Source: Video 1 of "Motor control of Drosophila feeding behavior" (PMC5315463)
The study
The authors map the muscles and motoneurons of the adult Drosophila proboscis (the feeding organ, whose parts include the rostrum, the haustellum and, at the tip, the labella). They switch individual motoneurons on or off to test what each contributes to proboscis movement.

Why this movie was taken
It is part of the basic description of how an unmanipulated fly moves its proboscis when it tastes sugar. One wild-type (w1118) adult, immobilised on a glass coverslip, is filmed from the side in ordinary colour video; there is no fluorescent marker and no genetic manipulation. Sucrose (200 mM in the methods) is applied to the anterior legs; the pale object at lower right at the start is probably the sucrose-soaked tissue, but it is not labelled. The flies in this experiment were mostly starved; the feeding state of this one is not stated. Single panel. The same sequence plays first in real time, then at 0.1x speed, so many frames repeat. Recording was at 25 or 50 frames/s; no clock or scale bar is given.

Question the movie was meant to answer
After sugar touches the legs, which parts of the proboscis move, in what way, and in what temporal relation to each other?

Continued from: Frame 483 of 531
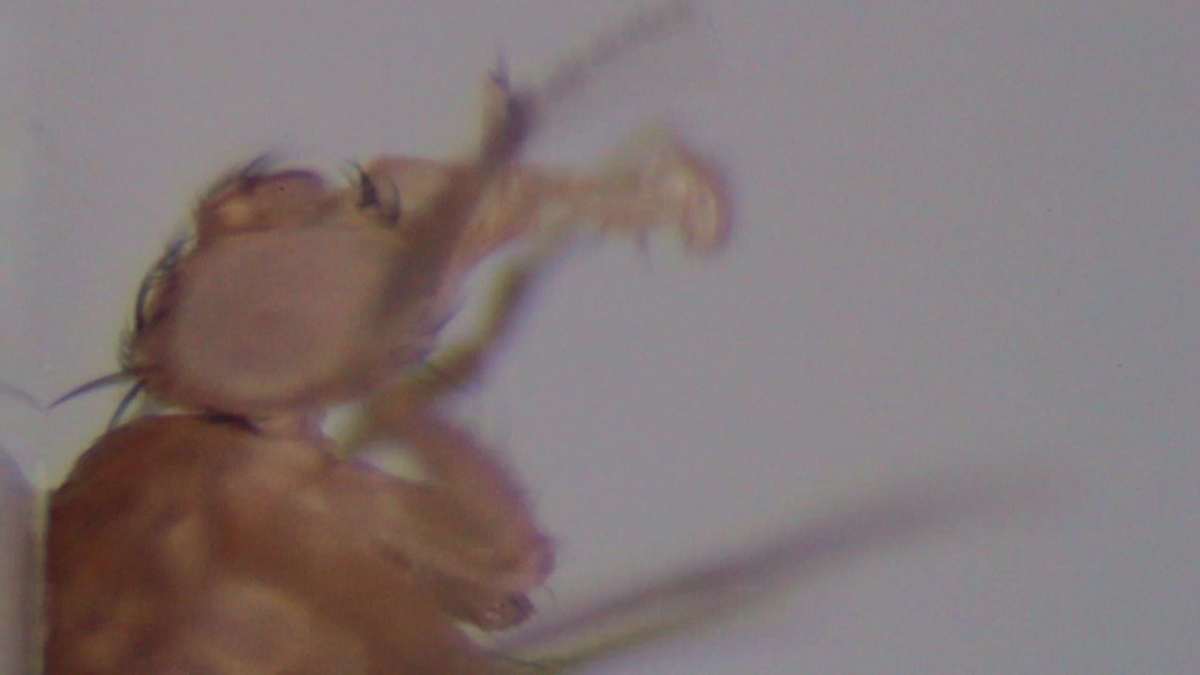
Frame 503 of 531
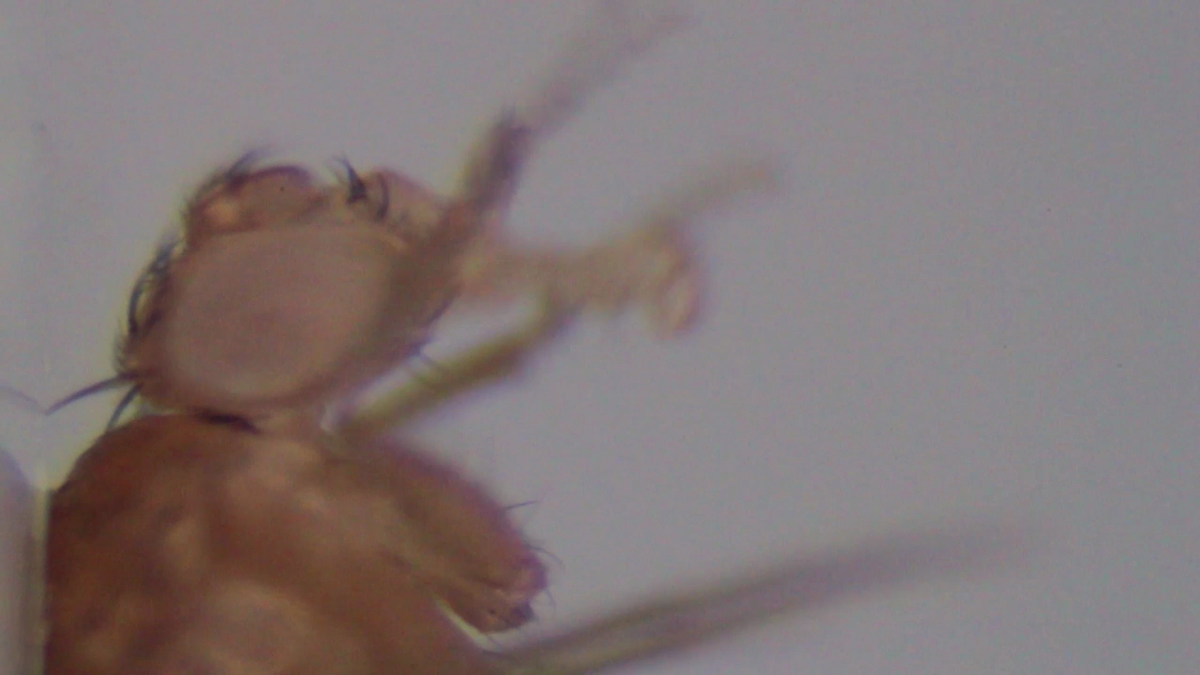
The proboscis base now joins the legward swing, so the fly is lowering its rostrum while the haustellum stays unfolded. The rostrum's face-side edge, nearly level at frame 483, slopes back toward the head at 493 and more steeply by 503. The visible base of the haustellum shifts legward with the labella. The haustellum keeps its length as the tip moves inward. The head is meanwhile lifting back by about 2°, which would carry the tip away from the legs, so the swing comes from the proboscis joints. Weakening protractors or active rostrum retractors could cause this.

The swing may begin retraction or be a searching sweep: another sugar-stimulated fly of this study lowers its extended proboscis toward the legs in a similar way and then extends it again.

The labella blur at 493, then sharpen as a hooked leg-side lobe. Labellar folding may be starting, but the farther foreleg's tarsus obscures the palp-side corner.

The nearer foreleg tilts outward at 493, then reverses toward the face as the swing continues, so it is unlikely to be driving it. The farther femur rotates the same way as the proboscis and its knee opens, leaving dragging possible.

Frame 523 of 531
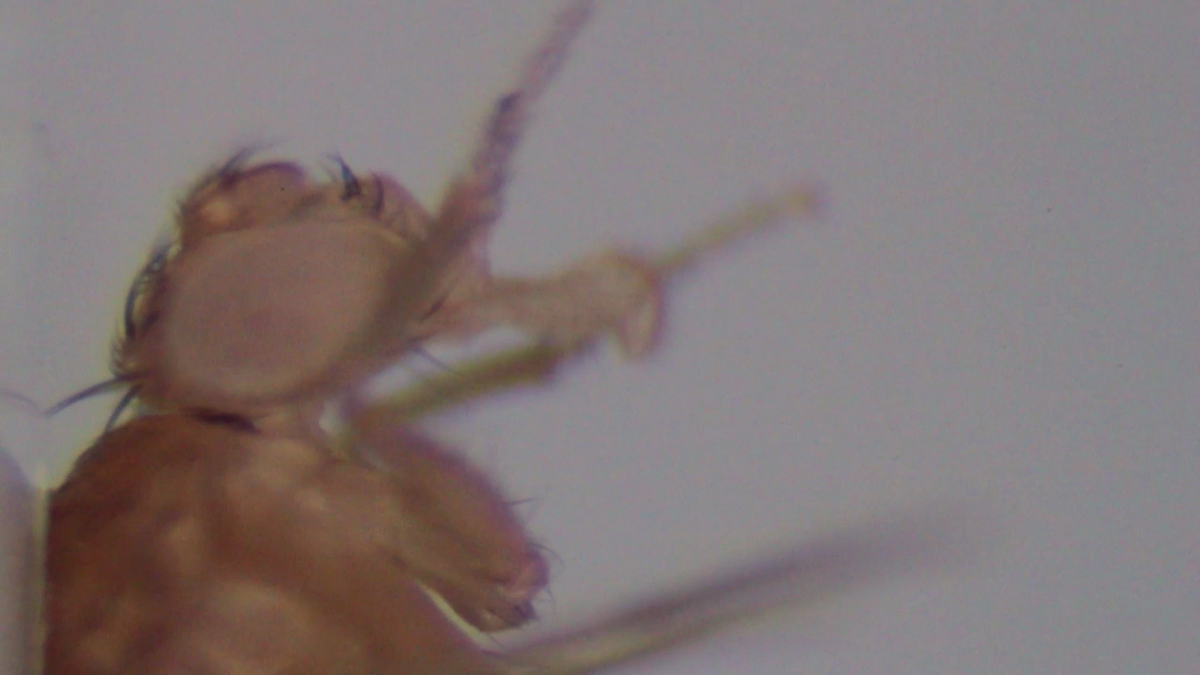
The fly is still lowering and drawing in its proboscis, mainly at the base. From frame 503 through 523 the labella travel toward the head, by more than its small backward lift explains, while the legward swing slows. The rostrum's edge sinks quickly to about frame 513 and then nearly stops. The haustellum's base sinks too, narrowing the gap to the farther femur. Weakening protractors or active rostrum retractors would both explain this. The haustellum now looks somewhat shorter but shows no clear bend back on the rostrum, so its folding has probably not begun in earnest; tilt in depth could also shorten it.

The palp-side labellar corner partly reappears by 523, giving a compact, legward-turned tip, while the leg-side lobe stays hooked. Partial labellar closing is therefore plausible but unproven.

The farther tarsus moves outward as the labella move inward, so dragging by that leg does not readily explain the movement. The nearer foreleg swings toward the face, then slows. The recording ends with the proboscis still well out and its movement slowing, so it cannot tell incipient retraction from a downward reach that would have been followed by another extension. In another sugar-stimulated fly of this study, true retraction shows the haustellum bending back toward the palp while the rostrum is still out, which is not seen here.

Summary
Leg taste neurons signal sugar to the brain, which recruits motoneurons that open the jointed proboscis; this pathway is known from other work. Here a tarsus visibly meets the pale object near frame 8. The proboscis first bulges at frames 10-11 (replay 162-181), a lag of two or three recorded images, roughly 0.04-0.12 s at 25-50 images/s, and longer if the nearer tarsus met the wet margin earlier. The haustellum separates while the rostrum is still swinging (replay 236), and the chain nears full extension by about frame 27, with the rostrum still rising slowly until about frame 34. The tarsus springs free near frame 26, yet the proboscis stays out. The labella curl toward the legs, then turn outward from frame 28 to about frame 40 (replay 342-471). The head nods forward on the neck by about 7° over frames 31-41, carrying the extended proboscis outward and legward. From frame 42 the haustellum itself swings toward the legs, and the rostrum then sinks (replay 493-523), either beginning retraction or making a searching sweep. The recording stops at frame 46; a blank gap and the slow replay of the same single response follow.

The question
Partly answered. The rostrum, haustellum and labella all move, in a base-to-tip order with strong overlap, and the head adds a late nod. The rostrum swings out first (fast in replay 182-260, then slowly to about 410). The haustellum begins opening by 236 and dominates from about 260 to 343. The labella begin changing shape near 303, during the haustellum swing, then turn toward the palp side until about 470, without clear broadening, which fits labellar extension more than visible spreading. Rostrum lowering is visible from 493 to 523, with the haustellum still unfolded, but the movie stops before any folding. Legs hide part of the base late on, side view hides labellar spreading, and one fly at 20-40 ms resolution cannot establish typical timing.

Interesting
1. The proboscis stays extended after the tarsus springs free (frames 27-41). The motor command may persist, or sugar left on the tarsus may keep driving it. Persistence is clear, and other flies of this study filmed at 22 °C also stay extended after the food is withdrawn; its cause is not clear. Rinse the tarsus, or activate sugar neurons with brief light pulses, and time the hold.

2. The labella curl toward the legs, then their face turns by roughly 45° relative to the head while keeping its length (replay 303-471). This could be passive unfolding followed by active labellar extension. I am fairly sure of the shape change, less of its cause. Film from the side and head-on at high speed while silencing labellar extensor or abductor motoneurons separately.

3. The head's nod and the final legward sweep suggest that the fly aims the extended proboscis using neck and base joints, perhaps searching where the food was; in another fly of this study a similar sweep ended in renewed extension. Struggling or early retraction could look the same here. Film longer with the forelegs restrained and the sugar placed high or low, and image retractor and protractor motoneuron activity.

